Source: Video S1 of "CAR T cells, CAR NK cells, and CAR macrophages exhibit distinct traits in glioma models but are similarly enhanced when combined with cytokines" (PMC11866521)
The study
The authors use mRNA electroporation to make mouse and human T cells, natural killer cells and macrophages that carry the same chimeric antigen receptor (CAR), built on NKG2D, which binds ligands on glioma cells. They compare how each cell type acts on tumour cells in culture and in mice.

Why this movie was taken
It is one of a set of live co-culture films with T cells. Mouse GL-261 glioma cells expressing tdTomato (red) were seeded first on 96-well plates (10,000 per well). Primary mouse T cells, expanded from spleen, were then added at two per tumour cell. The T cells carry ZsGreen mRNA (green) so that they can be seen. In this film they are the mock condition: no CAR mRNA. Companion films show T cells with the full CAR, T cells with a CAR lacking its CD3ζ signalling domain, and tumour cells alone. Images were taken every 10 min on a MuviCyte microscope; the printed clock runs from 00:20 to 34:30 h. Scale bar 100 µm.

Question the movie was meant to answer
How do the area covered by glioma cells and the behaviour of both cell types change over time when T cells without a CAR are present?

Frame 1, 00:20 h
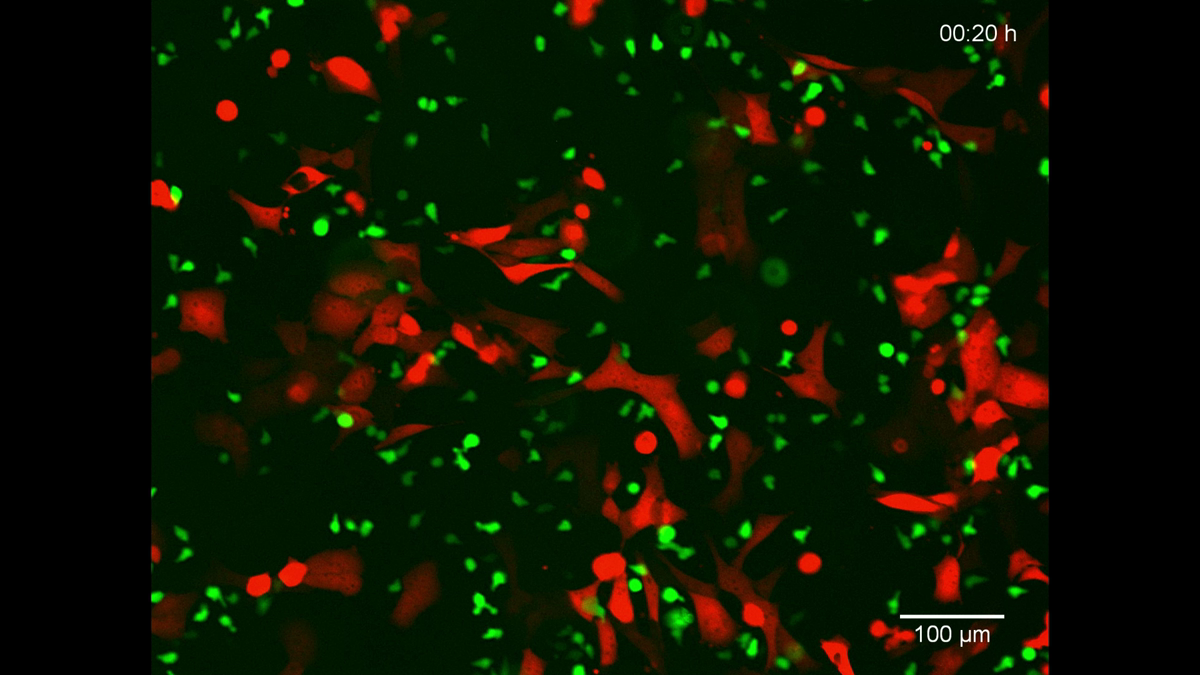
Two cell populations share this well: adherent GL-261 glioma cells, which make tdTomato, and smaller spleen-derived T cells that translate ZsGreen from electroporated mRNA. A T cell normally crawls over its targets and kills only when its receptors trigger signalling, usually the T cell receptor recognising peptide on MHC. An NKG2D-based CAR would bypass that by coupling glioma stress ligands to CD3ζ. These mock T cells lack it. Activated mouse CD8 T cells can carry their own NKG2D, but it mainly costimulates. The film therefore asks what contact, crowding and any CAR-independent killing do to glioma growth.

At 20 min the glioma cells are attached but well short of confluence: spindle-shaped and polygonal cells sit in loose patches, with much free substrate to grow into. Scattered round, bright ones could be in mitosis, poorly attached or dying; one frame cannot separate these. Many T cells are already elongated or tapered, the polarised shape of crawling lymphocytes, although motion is not yet shown. They lie scattered, mostly in the gaps, with a few touching tumour cells and no broad gathering around them. Their uneven ZsGreen probably reflects unequal mRNA uptake or translation, and the signal should fade as mRNA and protein are degraded or diluted.

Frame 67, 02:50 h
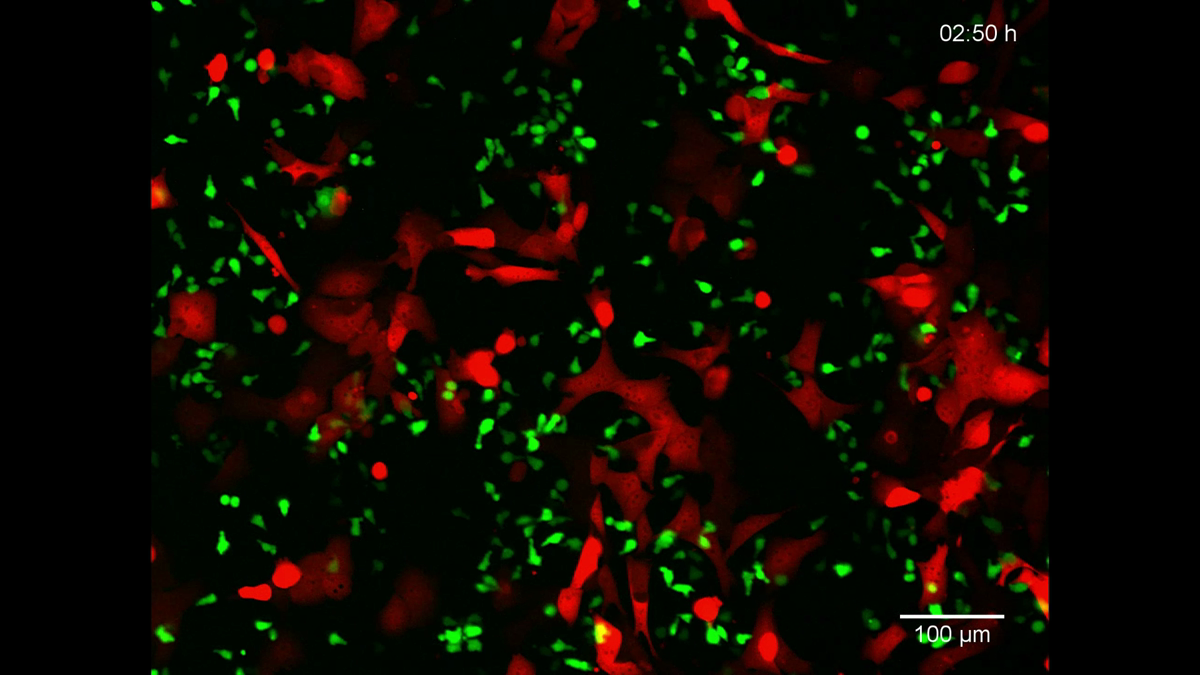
The glioma cells are still settling and spreading, and T-cell contact is not visibly stopping them. One round, bright cell in the central patch flattens within about an hour, revealing its nucleus as a darker disc, then extends and joins its neighbours. No daughter pair appears, so it was probably a viable, loosely attached cell respreading, driven by integrin adhesion and actin protrusion. Other round cells persist, their fate still open.

The T cells are now clearly motile, changing position and shape between time points. More occupy the plane, probably through late settling and crawling into view, since 2.5 h is short for much division. They form loose groups, mostly in the gaps; in activated T cells elsewhere, LFA-1–ICAM-1 adhesion drives such clustering. Several lined the concave edge of the large central glioma cell around 01:30 h, then moved on, leaving it intact and spread. That fits transient scanning without a sustained killing synapse, although delayed killing remains possible.

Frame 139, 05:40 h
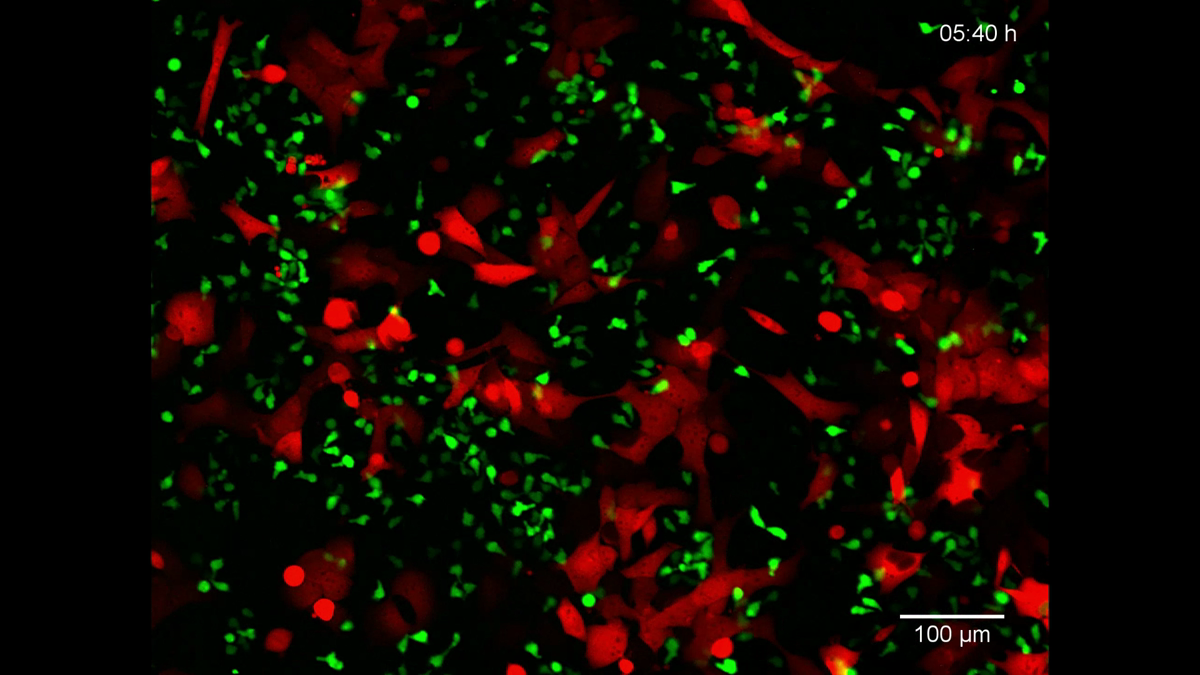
The glioma cells are still spreading and have probably begun dividing, so this co-culture remains permissive for growth. Two long-lived round cells resolve as viable: one near the lower central patch elongates by 04:40 h and is broadly spread by 05:40 h, even with T cells around it; another, in the gap to its upper right, becomes a spindle by 05:10 h. Beside that one, a flat cell retracts and rounds by 04:40 h and looks two-lobed at 05:10 h. This suggests mitotic rounding and cytokinesis, though separate daughters are not yet clear.

One tumour cell in the upper left has probably died, leaving a cluster of small tdTomato-positive fragments from about 03:30 h. T cells are nearby, but apoptosis from plating stress would look the same.

The T cells keep crawling, gathering and dispersing in the gaps. The central patch they scanned earlier survives and remodels, which weakens the case for delayed killing there.

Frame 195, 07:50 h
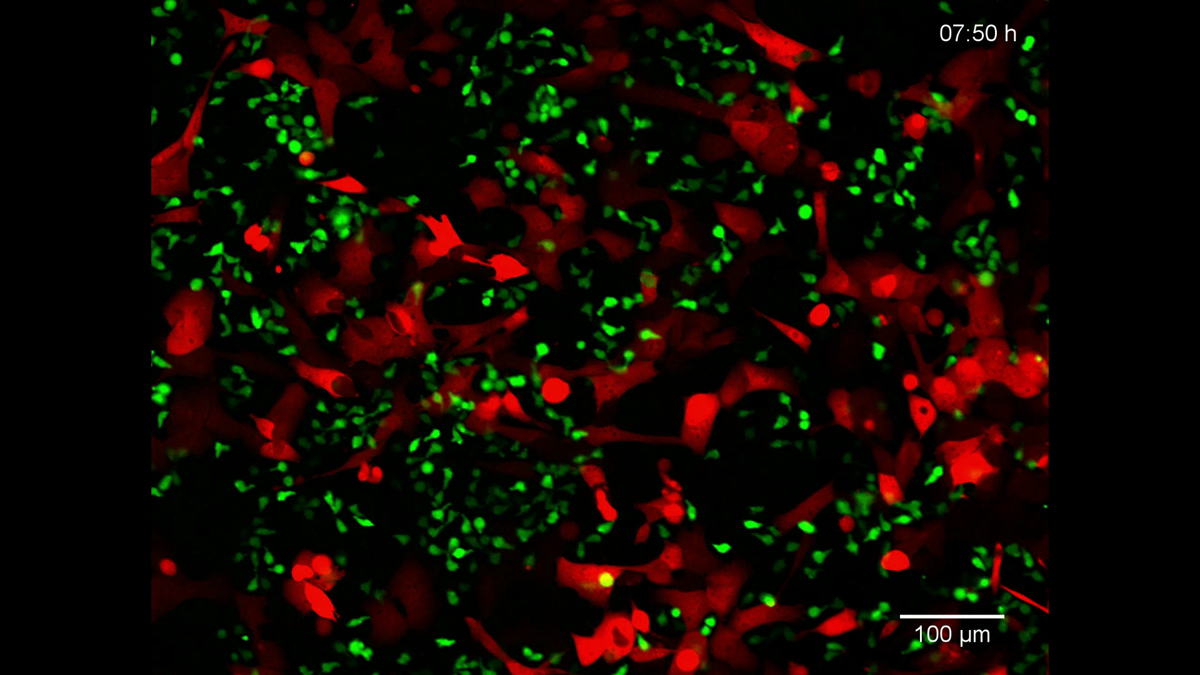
The glioma cells are dividing, while their central patch remodels and shows local loss. Left of centre, a smooth round cell becomes two touching, equal bodies at 06:10 h, and both flatten into the neighbouring cells by 06:30 h. Near the lower left, another round cell is a pair by 06:00 h. Both follow the order expected of mitosis, cytokinesis and respreading, with T cells in the surroundings.

The central sheet the T cells scanned earlier thins into cords and opens gaps. One cell at its junction rounds up by 06:40 h, then re-extends into a thick column by 07:50 h, so contraction alone is not death. Two spindles left of centre likewise round around 06:20–06:40 h and respread with ragged edges.

Just below, several cells do look worse: they shrink into bright, lumpy bodies by 07:10 h and beaded pieces by 07:50 h, suggesting apoptotic blebbing. T cells gathered there beforehand, so limited CAR-independent killing is possible, but intrinsic stress would look the same. One round T cell stays on a neighbouring glioma cell, which remains spread. The cell I suggested was dividing is still a single round body, which weakens that reading.

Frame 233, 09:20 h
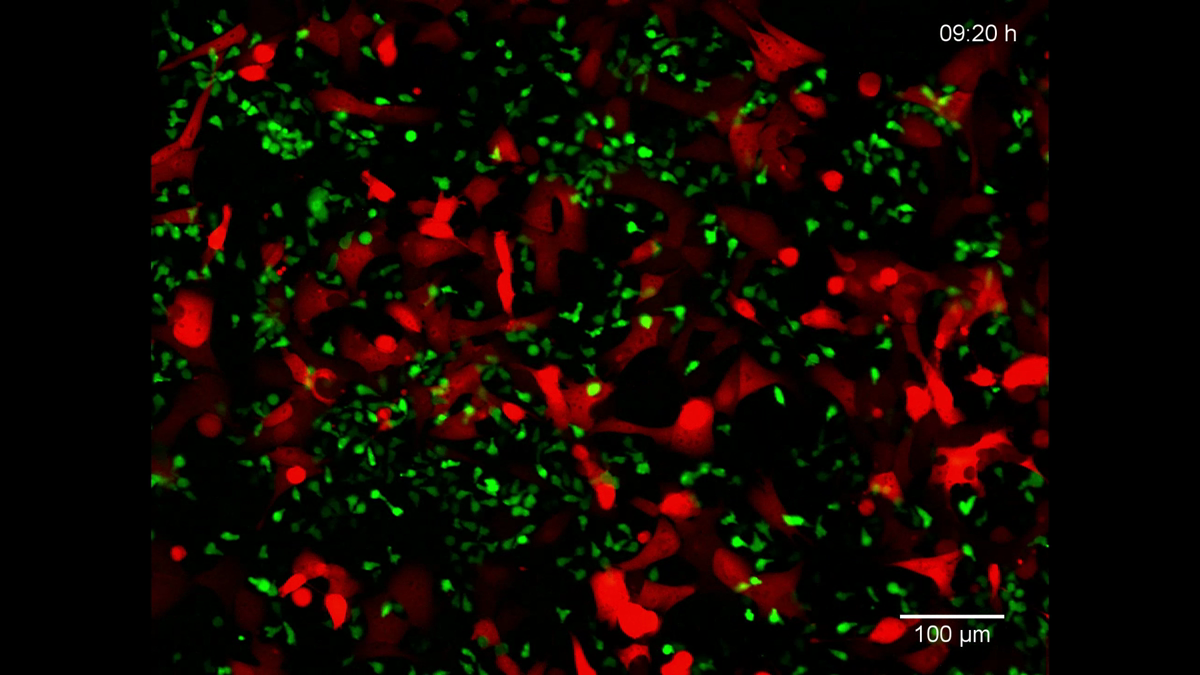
The glioma cells keep dividing and cycling between rounded and spread states, and T-cell contact is brief and followed by no clear lysis. On the central cords, a large round cell pinches into a dumbbell at 08:40 h, keeps its waist to 09:00 h and elongates again by 09:10 h. That is probable cytokinesis among crowded T cells, although the halves stay joined.

The beaded cell I read as probably apoptotic, below the central cords, pulls back into one body by 08:20 h, spreads a triangular base by 08:30–09:00 h and is compact again at 09:20 h. I therefore retract probable death for that cell; reversible blebbing during retraction fits better.

The neighbour carrying the round T cell loses it by 08:30 h, then contracts into a tall, bright block without fragmenting. Delayed injury is possible, but so is ordinary rounding. To its right, T cells crowd a small round tumour body around 08:00–08:30 h, then disperse and leave it whole, consistent with failed or incomplete activation.

Paired round cells near the upper left from 08:20 h may be daughters, but two neighbours rounding together would look similar. T cells remain motile, with a tight cluster nearby, probably held by T-cell–T-cell adhesion.

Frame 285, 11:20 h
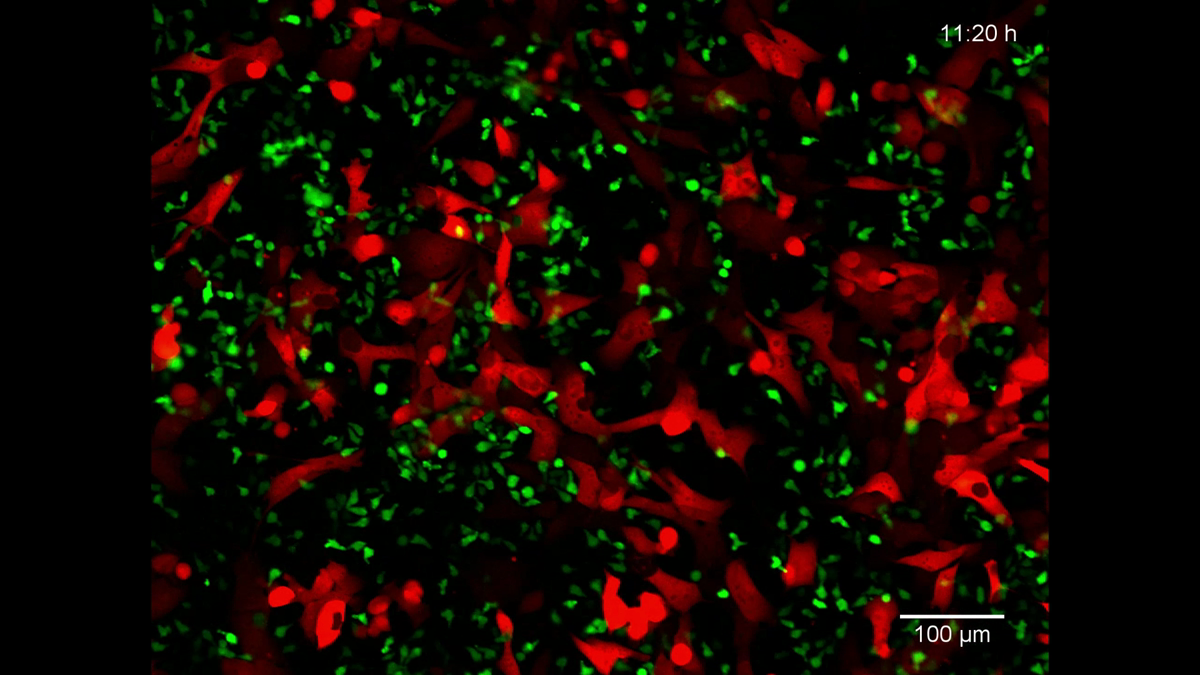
The glioma cells are dividing and rebuilding a connected network under continuing T-cell traffic. In the lower left, one large round cell at 10:10–10:20 h becomes two separate bodies at 10:30 h, which move apart by 10:40 h and stay apart at 11:00 h, as daughters would. The formerly beaded cell below the central cords broadens by 10:20 h and joins long neighbouring cells by 11:20 h, which supports my retraction of its death. A left-hand spindle also spreads and lengthens after T cells line its flank around 10:20 h. Protrusion and adhesion are evidently still working in contacted cells.

Left of centre, a flat cell with a T cell over it at 09:40 h contracts within about 10 min, is round by 10:20 h and looks two-lobed at 10:40 h, but is a single body again at 11:00 h. Mitotic rounding would fit, yet contact-triggered retraction remains possible.

A broad cell at the left edge fares worse: it rounds by 09:50 h and turns ragged and lobed from 10:10 h. T cells gather beside it, so early death is plausible, yet earlier blebbing cells recovered. T-cell groups loosen and re-form, and the dense lower-left crowd thins, as expected for motile cells without lasting target engagement.

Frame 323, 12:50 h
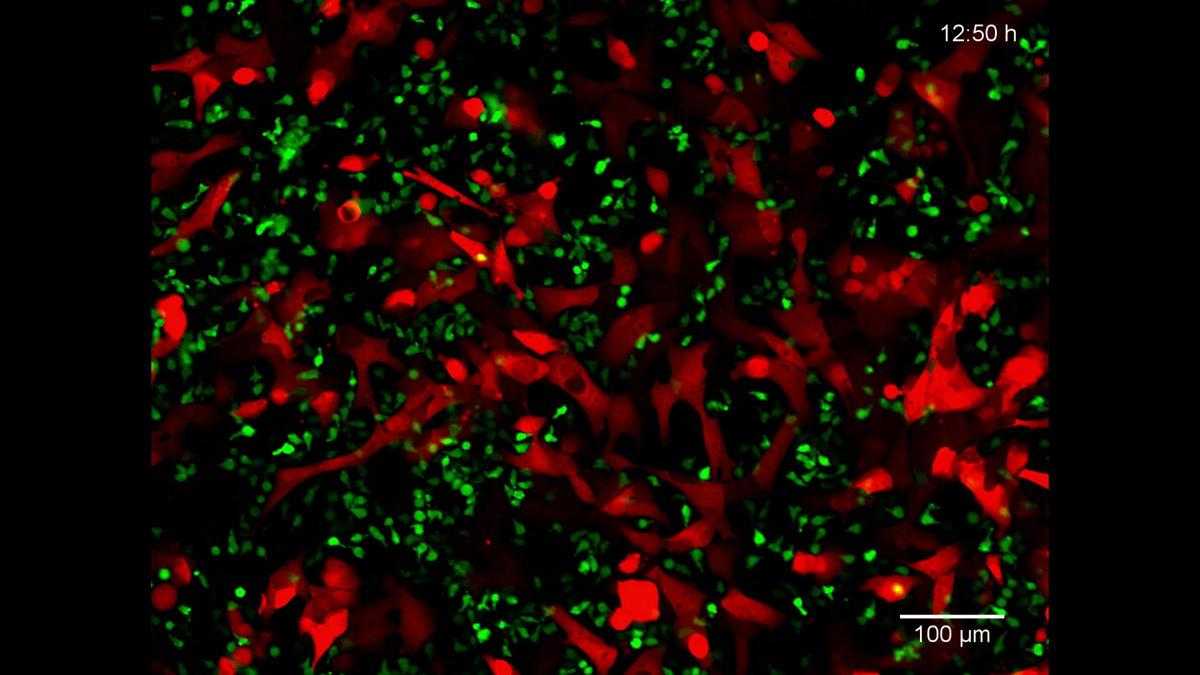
The glioma cells are still rebuilding their network, and even persistent T-cell association brings no visible lysis. The round body on the central cord flattens by 11:50 h and forks into broad arms, while the left-hand spindle now bridges to the central patch. A column in the lower right rounds at 11:30 h, becomes paired by 12:00–12:10 h and still looks double at 12:50 h. Cytokinesis is probable, though the halves have not spread apart.

In the upper left-centre, a ZsGreen-bright T cell stays with one glioma cell throughout and moves with it. The T cell may be attached or internalised, but the glioma cell keeps its shape, so no effective lethal hit is evident. Nearby, a spindle forms a ring around a dark cavity by 11:50 h, and the ring later sits apart from the spindle. Diffuse ZsGreen signal overlies the ring at 12:40–12:50 h, so a passing or enclosed T cell is possible alongside a large vacuole; death is unproven.

The ragged left-edge cell remains one body, which weakens early death.

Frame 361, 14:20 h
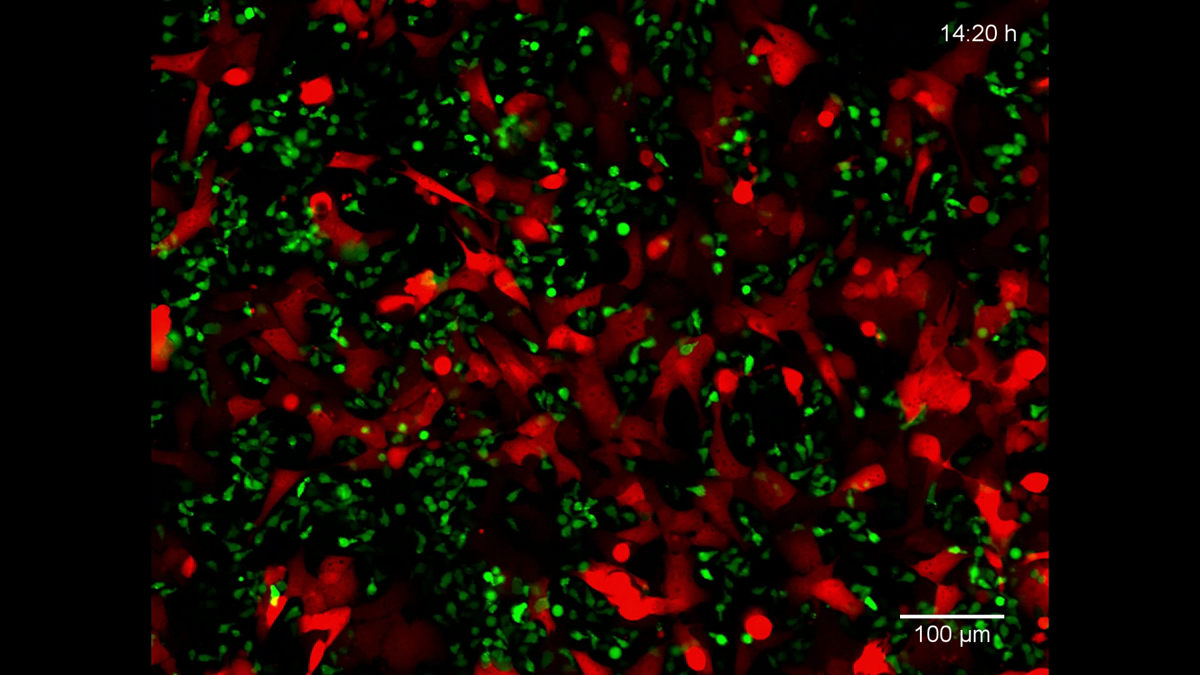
The glioma network keeps breaking and rebuilding as its cells retract and respread, again without clear T-cell killing. Right of centre, the arch around a T-cell-filled gap thins and parts by 13:50 h. Its upper portion recoils into a compact, bright body by 14:00 h, leaving a thin strand, while the lower portion shortens. Actomyosin tension overcoming adhesion probably drives this; T cells may disturb the contact, but the body stays whole. The left-hand bridge also separates by 14:20 h.

Upper left of centre, one glioma cell is overlain by diffuse ZsGreen signal at 13:50 h, turns ragged at 14:00 h and is a knobbly cluster at 14:10 h. This is the closest match here to a contact-linked hit, but reversible blebbing would look the same at this stage.

Recovery continues too. The large block-like cell near the bottom stretches into a broad, lobed body. The lower-right pair flattens and dims by 13:20 h, consistent with respreading after division, but I cannot resolve two daughters. The T cell riding the upper left-centre glioma cell is gone by 13:20 h and its host persists, so attachment now seems likelier than internalisation. The ring-bearing cell extends again, favouring viability.

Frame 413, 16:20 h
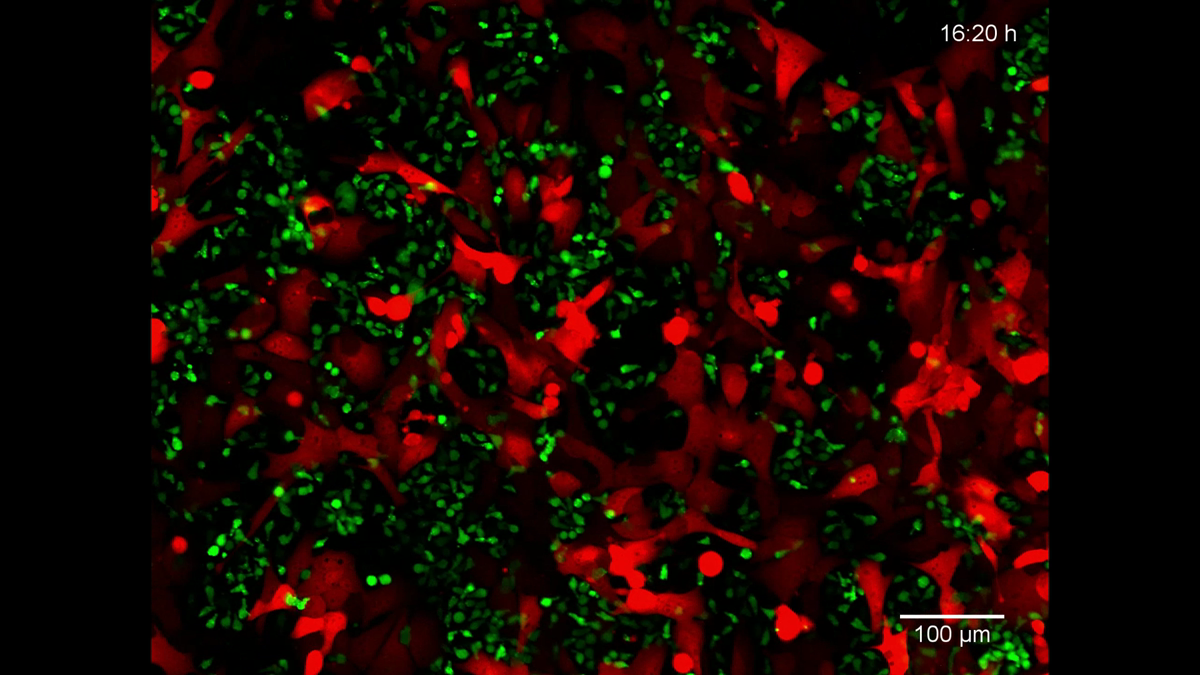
The glioma cells are reorganising into a broader network that leaves rounded pockets, many holding T cells, probably because motile T cells collect where the tumour cells leave space. Spreading and retraction run side by side. Below the broken arch, tumour cells broaden and join into a flat central sheet by 16:20 h. Two bodies at its upper right, compact at 14:20 h, become flatter and dimmer from 15:40 h, so the earlier retraction there was reversible. To the left, a broad cell contracts into a bright block between 15:00 and 15:20 h. This suddenly opens a gap with few T cells, and T cells enter afterwards, so tension and failing adhesion explain it better than a local attack; the block extends again by 16:20 h.

Upper left of centre, the knobbly cluster gathers into two smooth bodies side by side by 15:20 h, which persist to 16:20 h and argue against death. Left of centre, a cell round at 16:00 h is two separated bodies at 16:10 h, and the lower one is spreading by 16:20 h, so division or reversible blebbing fits.

Near the bottom centre, a smooth round tumour cell appears at 16:00 h where a branched cell lay 20 min earlier; mitotic entry is plausible, but no division is visible yet. At the ring-bearing cell, the ring has opened into a cap with T cells beside it, so its nature and fate stay unresolved.

